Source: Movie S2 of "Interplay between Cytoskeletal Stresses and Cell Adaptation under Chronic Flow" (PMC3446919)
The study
The authors put a stress-sensitive FRET sensor into the actin cross-linking protein α-actinin, express it in MDCK cells (a dog kidney epithelial line) and follow actinin stress and actin organisation while the cells are under steady fluid flow in a microfluidic channel.

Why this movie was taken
It is the FRET-ratio record of cells exposed to a shear stress of 0.74 dyn/cm2, with no inhibitor stated; other movies show CFP images under flow, cells without flow, and cells with a channel blocker. Cells were transiently transfected with actinin-sstFRET (Cerulean donor, Venus acceptor). Each pixel shows the acceptor/donor ratio in a 16-colour map: warm colours (red) mean a higher ratio and lower α-actinin stress, cool colours (blue) a lower ratio and higher stress. Single panel, 63x oil objective, one image every 2 min for a stated 3 hours (85 frames in the file). According to the caption, an arrow marks the start of flow. No clock or scale bar is visible in the first and last frames.

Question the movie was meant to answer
Does the FRET ratio in the cells change after flow starts, and if so in which direction, when and where?

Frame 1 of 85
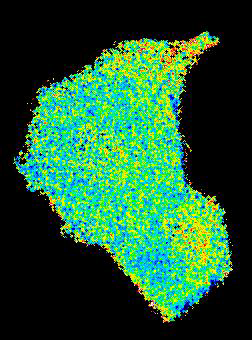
Α-Actinin ties actin filaments together in the cortex, stress fibres and adhesions of these MDCK cells, so it carries part of the pull that myosin II generates against the substrate and, in groups, against neighbours. The sstFRET cassette within it reports that load: tension changes the geometry between Cerulean and Venus and lowers energy transfer, so a falling ratio means more stress in actinin. Flow will drag on the exposed surface, and the experiment asks whether actinin's load rises or falls as the cytoskeleton transmits that force and adapts.

No flow arrow is visible, so this is probably the resting baseline. Two touching cells fill the outline: the companion CFP record of the same cells (Movie S1) shows two nuclei, one in the broad body and one in the rounded lobe, although their border is not clear in the ratio. Most of the body has a low-to-intermediate ratio, consistent with moderate resting stress, and the narrow protrusion and its base are higher. The high-ratio patch in the lobe lies on the second cell's nucleus, where the sensor is dim, and the low-ratio spot beside it lies in that cell's brightest cytoplasm. Across the pair, dimmer places tend to read higher, so these contrasts may come from thickness or background as much as from tension. The concave margin could be under tension between its ends, but CFP shows no bright actinin bundle along it. The very low ratios there, opposed by high-ratio edges on the other side, suggest channel misalignment. Pixel-scale speckle is mainly ratio noise; regional averages are the meaningful readout.

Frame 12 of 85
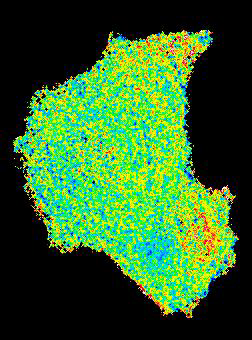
Flow starts at the very end of this interval: the onset arrow appears in frame 11 alone, at about 20 min. Before it, α-actinin is already unloading slowly, as the mean ratio of the pair climbs by about 4% of the displayed colour range. In the first frame after the arrow the ratio steps up by about another 5%, over the body and in the high-ratio zone at the second cell's nucleus together. A quick release of actinin load under shear would do this, but one frame cannot show that it lasts. The earlier drift cannot be a shear response; relaxing myosin pull, actin turnover, Cerulean bleaching or focus drift could each contribute. The low-ratio spot stays strongly low throughout the baseline, so the slow drift is not uniform.

The margins are protruding, and the pair gains about 8% in area, mostly before flow. A small bulge on the side opposite the concave edge travels along the border, and a new bump grows near the narrow protrusion, where the cells fill in to make a broad, high-ratio corner. In the companion CFP record bright, curling actinin-rich ruffles move along the same border and sweep over the larger cell toward that corner, so these bulges are probably waves of actin assembly rather than effects of flow. The concave margin persists, so its ends are probably still holding.

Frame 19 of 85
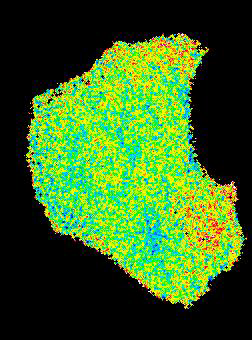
Α-Actinin load falls in both cells within minutes of flow onset. After a brief dip in ratio at about 24–28 min, back to the level just before flow, the mean ratio rises sharply from about 28 to 32 min and holds there through 36 min, about 8% of the displayed colour range above its level just before the arrow. The larger cell's body, the second cell's lamina and its nuclear zone all take part, so this is a pair-wide change and not a local one. Shear may be letting the cytoskeleton relax, by actin disassembly, weaker myosin pull or both. The dip could be a short contraction before that release, but the companion CFP images lose fine detail from about 26 min, so a focus change or loss of fine actin structure may add to the swing. Acceptor bleaching would lower the ratio and cannot explain the rise.

Meanwhile the pair rounds off its outline. The small bulge is resorbed and a thin tip on the lobe pulls back, and the bright ruffles seen in CFP before flow are gone. This suggests that protrusive actin assembly subsides as load falls. The broad corner stays high-ratio although its tip retracts, so low apparent load there does not require fresh protrusion. The low-ratio spot and the high-ratio nuclear zone remain distinguishable as the whole map shifts upward.

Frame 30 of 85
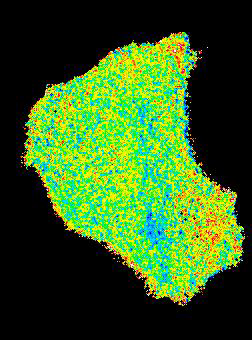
The cells hold a lowered α-actinin load. The mean ratio creeps up to its maximum at about 42–46 min, some 20–25 min after flow began and about 10% of the displayed colour range above its level just before the arrow, and then stays nearly level to 58 min. This is the clearest sustained response so far, and it follows flow onset, although the drift already under way before flow may account for part of it. In the companion CFP record actin detail begins to sharpen again from about 44 min while the ratio stays high, so lost focus alone does not explain the plateau.

The two cells begin to show a border. From about 52 min a low-ratio band appears in the second cell, roughly parallel to the concave margin and continuous with the low-ratio spot, and CFP places it next to the contact between the cells, where actinin is starting to collect. Actinin may be bearing more tension there, but small misalignment of the two channels beside a bright junction could mimic part of it. The high-ratio zone at the second cell's nucleus stays about as high, with a diffuse edge.

The pair shrinks by about 6%. The broad corner pulls back, leaving a thin strand probably still attached like a retraction fibre, and the margin opposite the concave edge also retracts while the adjoining upper edge fills outward. In CFP, bright actinin cables appear along the outer margins of the larger cell, consistent with contraction at the rim even though average load is low.

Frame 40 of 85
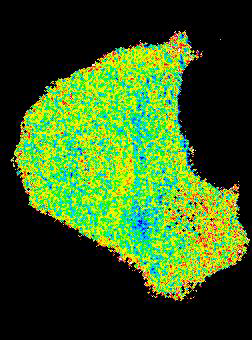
The cells rebuild their margins and contact while average α-actinin load stays low: apart from a brief dip around 70–72 min, the mean ratio remains on its post-flow plateau, about 40–60 min after onset. The margin opposite the concave edge reverses its earlier retraction. A small lobe sprouts beside the existing bulge within about 6 min, grows for roughly 8 min across a narrow cleft, then merges with it into one convex front, as expected if neighbouring lamellae fuse as actin assembly spreads sideways. Meanwhile the concave margin draws inward while its two ends lag as pointed tips, consistent with tension between persistent adhesions.

The low-ratio band becomes a clear strip with a sharp, nearly straight border. Its border coincides with a ridge of actinin in the companion CFP record, where the ridge strengthens and actinin collects along the outer rim of the larger cell. The band therefore probably marks the boundary between the two cells, on the second cell's side, rather than a fixed illumination fault. Greater junctional tension could lower the ratio there; the thin high-ratio line on the other side of the ridge also fits slight channel misalignment, so the tension reading is tentative.

The high-ratio zone at the second cell's nucleus persists, with scattered missing pixels that fit weak sensor signal in the nucleus. Flow is continuing, so actin is gathering at rim and contact without raising the average load.

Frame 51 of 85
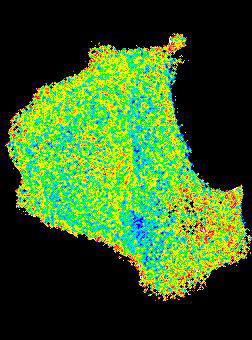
The larger cell keeps extending the side away from the concave margin, but through separate lamellae rather than one front. A small protrusion appears at the lower end of that margin within 4 min and fills out sideways. The edge between it and the main front then indents, mostly in the last 4 to 6 min, so the recently merged convex front has split again. A second lobe grows from the upper margin, while the neighbouring corner thins to a knob on a stalk. In the companion CFP record the actinin cable along the larger cell's upper rim runs into this knob, so the knob is probably that cell's anchored end. The upper part of the concave margin draws further inward as the knob lags.

About 60–80 min into flow, α-actinin load remains well below its pre-flow level. The mean ratio is at most slightly lower than at its peak, and a mid-interval dip recovers. The low-ratio band and spot persist. The band's border lies along the actinin ridge between the two cells and its upper part shifts slightly with that contact, so it is a cell boundary and not a fault fixed to the image. Whether its low ratio means high junctional tension is less certain, because channel misalignment beside a bright ridge would also darken one side. The dim nuclear zone of the second cell still reads high.

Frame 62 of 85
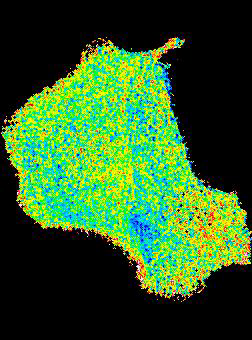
The larger cell is still pulling away from its old corner while spreading on its upper side, and α-actinin load begins to rise again. The mean ratio drifts lower by about 3% of the displayed colour range, in the larger cell and in the second cell's lamina, roughly 80–100 min after flow began. This step is small beside single-frame noise, but the average remains above the pre-flow level, so the unloaded state is weakening rather than gone.

The knob stays nearly in place as its stalk lengthens and the adjoining margin draws in, so it is probably held by an adhesion that the contracting body has not broken. The upper lobe keeps advancing, leaving a new concave edge between it and the stalk. The small lower protrusion broadens and its cleft with the main front becomes shallower, so the split is partly healing. The margin between that protrusion and the rounded lobe bows inward, and the companion CFP record shows a bright actinin cable along it, as expected if actomyosin pulls between two anchored ends. Total area falls only about 1%, so retraction and spreading nearly balance.

The low-ratio spot and the high-ratio nuclear zone persist, while the band at the cell contact becomes patchier. Low ratios widen along the upper concave margin late on, possibly reflecting local tension, though channel misalignment could mimic it.

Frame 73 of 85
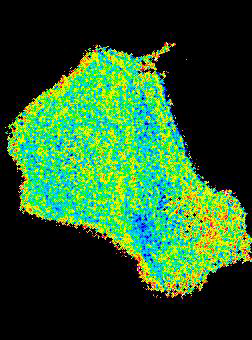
The cells switch to net withdrawal as α-actinin load climbs back. The mean ratio swings from frame to frame but falls by about 5% of the displayed colour range over 22 min, and by about 140 min, two hours after flow began, it is back near its level just before the arrow. The decline appears across the larger cell, in the second cell's lamina and in its nuclear zone. Rebuilt actin cables carrying more myosin pull would explain it. Venus bleaching also lowers the ratio; a cell kept without flow (Movie S4) drifts down too, but by less over its whole record.

Area falls by about 4%. The upper lobe stops advancing and retreats, the main front pulls back slightly, and the lower protrusion loses its rounded underside, leaving a sharper corner. The adjoining lower margin retracts and straightens, as expected if actomyosin tension outpaces actin assembly between remaining adhesions. The cleft beside that protrusion persists, so the healing I described earlier did not finish.

The long-lived knob thins into a ragged strand, and its tip starts to draw back in the second half, suggesting its adhesion is weakening. Signal gaps near the strand's base suggest thin cytoplasm there, close to the upper end of the contact between the two cells. The low-ratio spot and high-ratio nuclear zone persist.

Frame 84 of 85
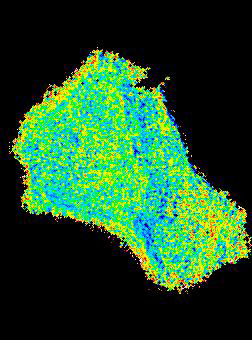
The larger cell finally frees its old corner. The strand holds through the first 4 min, then collapses into a stubby flap within the next 4 min. This abrupt recoil supports the earlier idea that its adhesion was weakening; it probably let go under cortical tension. The flap then blunts, and the gap beside it opens into a notch at the upper end of the contact between the two cells. The companion CFP record shows a dark gap opening there, so the cells are probably parting locally. The corner beyond the notch belongs to the second cell and late on carries a short thin spike, so it is probably still anchored.

Net withdrawal speeds up, with about 8% of area lost in 22 min: the upper margin and the main front draw in, and the rounded lobe loses its upper bulge and, last, its outer tip.

α-Actinin load shows no step at release but keeps rising. The mean ratio falls by about another 3% of the displayed colour range, to the level of the first frames, so the post-flow unloading has been reversed about 2 h 20 min after onset. The second cell's nuclear zone falls with the rest, which is why its high ratio softens. The low-ratio band looks more continuous late on, reaching from the notch toward the low-ratio spot. Load may be concentrating along the contact, though thickness or channel misalignment could contribute.

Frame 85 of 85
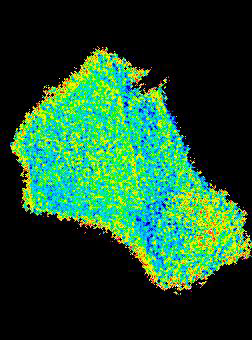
The cells barely change shape in these last 2 min, and the main load pattern holds. The mean ratio drops slightly in every region measured except the low-ratio spot, which continues the rise in α-actinin load, but a one-frame drop of this size is within about twice the usual scatter. The freed flap thins slightly on the side facing the notch, probably because cortical tension is still drawing in membrane that has lost its adhesion. The second cell's spike stays in place beyond the notch, so that end is probably still anchored. Low ratios look stronger at the notch's base, where load could gather as the contact remodels, but one frame cannot separate this from noise in thin cytoplasm. The second cell's nuclear zone still reads higher than its surroundings, although below its level through most of the record.

Over the whole record the ratio rises slightly before flow, rises further within about 12 to 25 min of onset, stays high for about an hour and returns to its starting level by the end. This implies that α-actinin is unloaded for a time under steady shear and then reloaded. A single pair of cells with a drifting baseline supports the timing better than it proves the cause.

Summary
Α-Actinin crosslinks actin filaments and shares the pull that myosin generates against adhesions; a falling FRET ratio reports higher actinin stress. The outline holds two touching MDCK cells, since the companion CFP record (Movie S1) shows two nuclei and an actinin-rich contact. The flow arrow appears only in frame 11, at about 20 min. The mean ratio creeps up before it, by about 4% of the displayed colour range. After onset it rises by about another 10%, with a brief dip at 24–28 min, and peaks at 42–46 min. It stays high for about an hour, falls steadily from about 100 min, reaches the level just before flow at about 140 min, and ends near its starting level.

The margin remodels throughout. The pair gains 8% in area by 22 min, shrinks until about 62 min, spreads opposite the concave margin to about 106 min, then withdraws faster and faster. Ruffles present before flow disappear in CFP, and from about 46 min actinin cables build along the larger cell's rim and at the contact. An old corner thins into a strand that collapses at about 148–152 min, probably through adhesion release, and a notch opens where the cells meet.

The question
Yes, the ratio changes after flow starts. It rises, meaning lower α-actinin stress, within about 12 min of onset, peaks at about 22–26 min, and has reversed by about 120–140 min of flow. The change spans most of both cells. Local contrasts overlie it: a low-ratio band appears beside the cell contact from about 52 min, and the second cell's nucleus reads high throughout.

The cause is less secure. The ratio was already rising before the arrow. The cell without flow (Movie S4) shows no rise, only a slow fall of about a third of the late decline here. The cell with the channel blocker (Movie S6), which its caption describes as showing no apparent change, still rises early in my reading, starting before its arrow, by about 5% in the cell body, and does not return. So a modest early rise is not specific to the uninhibited response; the larger rise and the full return are what stand out here. Focus softened in CFP from about 26 min and could add to the early step, but detail recovers while the ratio stays high.

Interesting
First, average load falls before the new actin cables appear, then rises as they persist. The cells may first loosen their network under shear and later rebuild it at the rim and contact, where it again carries tension. Confidence is moderate for the order and low for the causal link. Inhibiting myosin or actin assembly after onset, while tracking ratio and traction force, would test it.

Second, the low-ratio band follows the contact between the cells, so junctional tension may be high there. But ratio is lower where the sensor is brighter across the pair, and a thin high-ratio line on the other side of the ridge suggests misaligned channels. I have low confidence in the tension reading. A tension-insensitive sensor with E-cadherin labelled would separate these.

Third, the strand collapses without a step in average ratio, so its load may have been small or dissipated locally. I am fairly confident of the collapse, less of the interpretation. Imaging paxillin and the FRET ratio every few seconds while cutting similar strands by laser would test whether load redistributes nearby.

